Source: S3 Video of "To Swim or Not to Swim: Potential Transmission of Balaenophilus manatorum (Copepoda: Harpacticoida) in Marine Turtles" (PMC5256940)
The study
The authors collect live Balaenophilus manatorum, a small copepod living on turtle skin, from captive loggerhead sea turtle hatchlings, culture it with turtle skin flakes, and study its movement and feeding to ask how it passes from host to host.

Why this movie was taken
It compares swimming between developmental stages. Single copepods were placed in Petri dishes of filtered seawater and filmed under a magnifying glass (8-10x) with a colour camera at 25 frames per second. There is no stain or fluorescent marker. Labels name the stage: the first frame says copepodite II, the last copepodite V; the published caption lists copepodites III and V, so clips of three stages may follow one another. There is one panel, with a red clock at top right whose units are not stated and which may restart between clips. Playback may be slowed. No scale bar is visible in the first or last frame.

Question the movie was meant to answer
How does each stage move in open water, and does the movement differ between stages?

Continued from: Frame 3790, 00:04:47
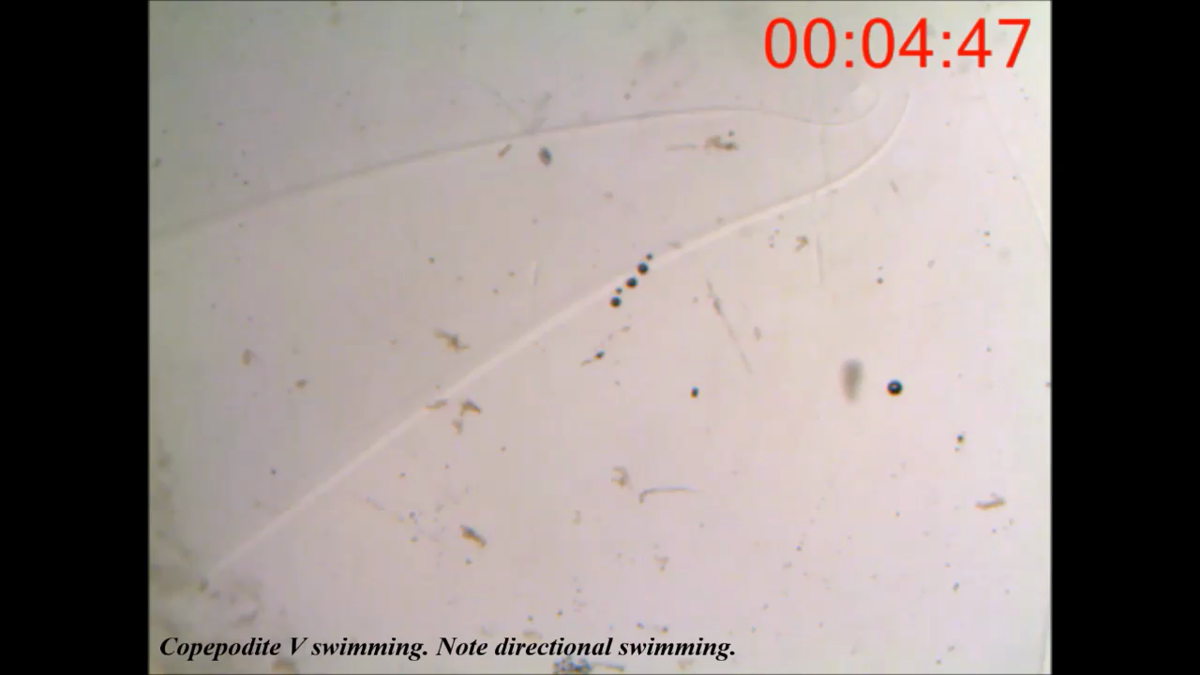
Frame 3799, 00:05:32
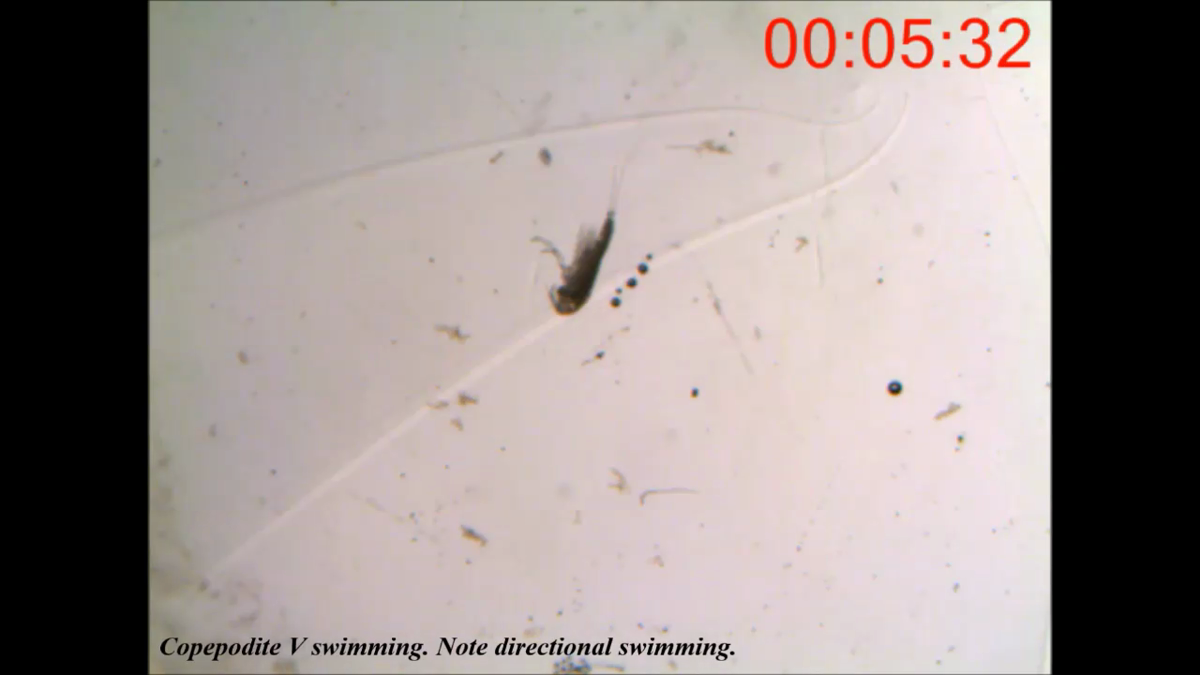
A copepodite V, probably the one that left, is back in view after a 45-unit clock gap and is most likely resting or poised before another launch. It lies side-on with a nearly straight trunk. Fringed limbs are swept back along the presumably ventral flank, and a curved pair of appendages reaches away from the front half of the body. Similar outlines came just before the launches at 1:31 and 4:45, though at 3:28 and 4:19 the limbs were spread to both sides, which may partly be the view from above or below. The raised pair could be the grasping legs, here with nothing to hold; in adults the first legs carry claws on both branches [PMC10383839].

Fine paired setae trail from the tail for about half a body length, and their faint tips may run farther. They could add drag at the rear and steady its heading, though that is a guess.

Bubbles and scratches stay fixed while several loose flecks have moved, which suggests limb wakes, drift or stirring rather than a shifted dish. How the animal returned is unseen, and this bout's course cannot be judged yet.

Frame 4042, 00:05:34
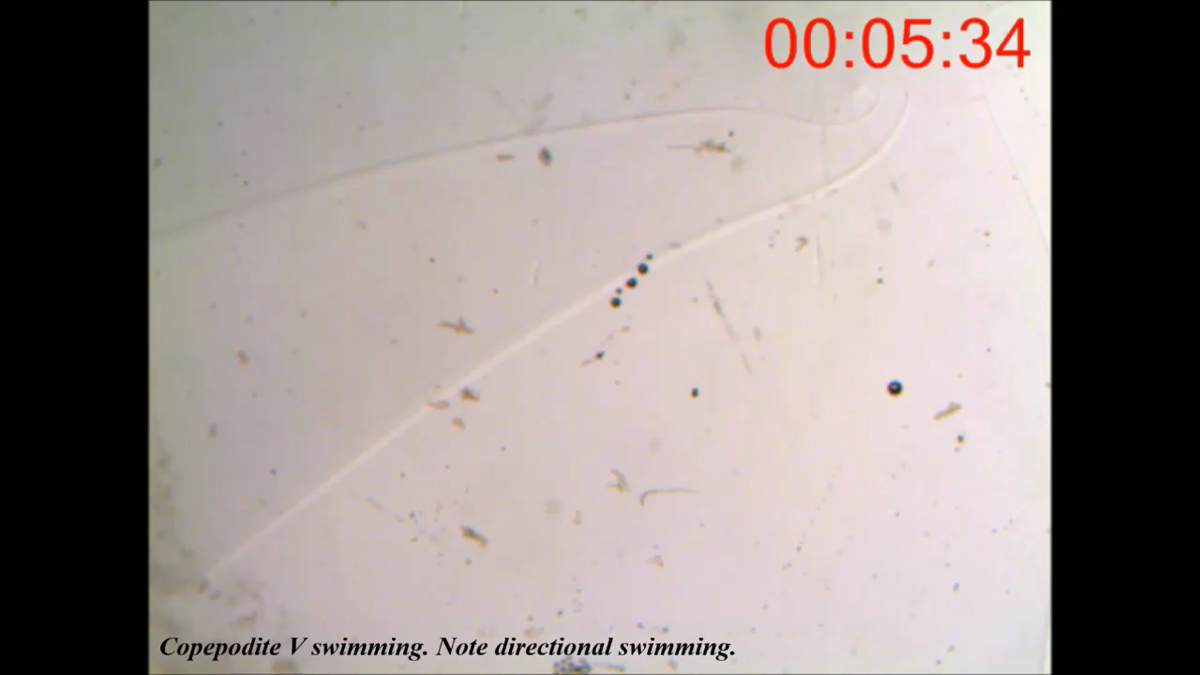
The copepodite V leaves its poised stance, tumbles close to its starting place and then streaks away; two slower replays settle the order. Its limbs blur as it moves headward by nearly half a body length. It then flips back toward its former tail end and hangs there for a moment, first strongly bent and then compact, limbs blurred around it, turning end-on to the viewer. From there it darts about a body length as a pale smear, swings round once more, and leaves on a nearly straight, steeply angled course, smeared over about two body lengths in one view.

Bending then extension again fits trunk muscles pitching and turning the body while the legs drive it. Blur over sharp floor specks suggests fast swimming off the bottom. Two nearby flecks rotate slightly, probably in its wake. The dish stays still and nothing is seen to touch the animal, so a spontaneous launch is plausible.

The sequence matches the earlier take-offs: manoeuvring first, then a fast dash out of the field. The dash is much quicker than anything in stages II and III and does not curl back within view, which fits "directional swimming", but only its first few body lengths can be followed.

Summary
Juvenile *Balaenophilus manatorum* swim in short bouts, probably driven by paired legs, while the trunk bends toward belly and back and the body rolls. The division of thrust between legs and trunk stays unresolved. The stage II copepodite swims figures of eight: at clock 0:34–0:39 and 1:05–1:13 it makes two lobes of opposite turn and ends near its start. A closer view at 2:28–2:36 shows it creeping, probably lifting off the floor, then bending one way and closing a loop the other way. The stage III copepodite (0:43–1:12) pauses, dashes, makes a tight loop and stops. Stage V copepodites (3:28–3:30; a separate clip around 1:31; 4:19–4:22; 4:44–4:47; 5:32–5:34) wait, turn sharply close to the start, then streak out of view within about a clock unit. Slower replays repeat these bouts. Such dashes could let late stages cross short gaps between turtles, but no host or transfer is shown.

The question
The movie answers this largely. All three stages swim without anything to grip, and the pattern differs. Stage II covers ten to thirteen body lengths yet returns to within about one and a half of its start (0:34–0:39, 1:05–1:13), because its turns reverse. Stage III mixes rests, dashes and loops (0:43–1:12): one bout swings left then right, the next turns almost always right, travelling about fifteen body lengths for a gain of about four. Stage V wheels first and then runs fast (1:31, 3:29, 4:22, 4:46, 5:34); at 1:31 the run is nearly straight for about four body lengths, although at 3:29 and 4:22 it still curves. Peak speeds rise from about five to ten to fifteen or thirty body lengths per clock unit. This agrees with the report that copepodites IV and V and adults swim fast and directionally [PMC5457584]. Few animals, differing magnification, and a field only some eight stage V body lengths wide limit the comparison, above all of straightness.

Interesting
First, stage II alternates left and right turns, so its path closes (0:36–0:39, 1:09–1:13, 2:31–2:36). At 2:33 it flips its tail toward its back, tips end-on and reverses. The two lobes are clear; that trunk flexion in opposite directions sets the turn is moderately likely, with rolling as an alternative. Two-camera, high-speed tracking of trunk, legs and path would test it.

Second, a loose fleck moves tailward as stage II passes (2:31–2:33), and flecks shift around stage V launches (4:19–4:22, 5:32–5:34). The limbs probably drive a wake, which might also stir skin flakes or carry scent. The wake is moderately likely, its functions speculative. Particle-image velocimetry with tethered and free animals would separate wake from kicks.

Third, stage V often rests with hind limbs swept back and front appendages held out (1:31, 4:45, 5:32). This may ready it both to launch and to grip with its clawed limbs. The repeated stance is clear, its purpose uncertain. The view shifts slightly at the 1:31 launch but not at 4:21 or 5:33, so escape and spontaneous starts both remain possible. High-speed filming with skin, inert surfaces and controlled water pulses could test gripping and escape.

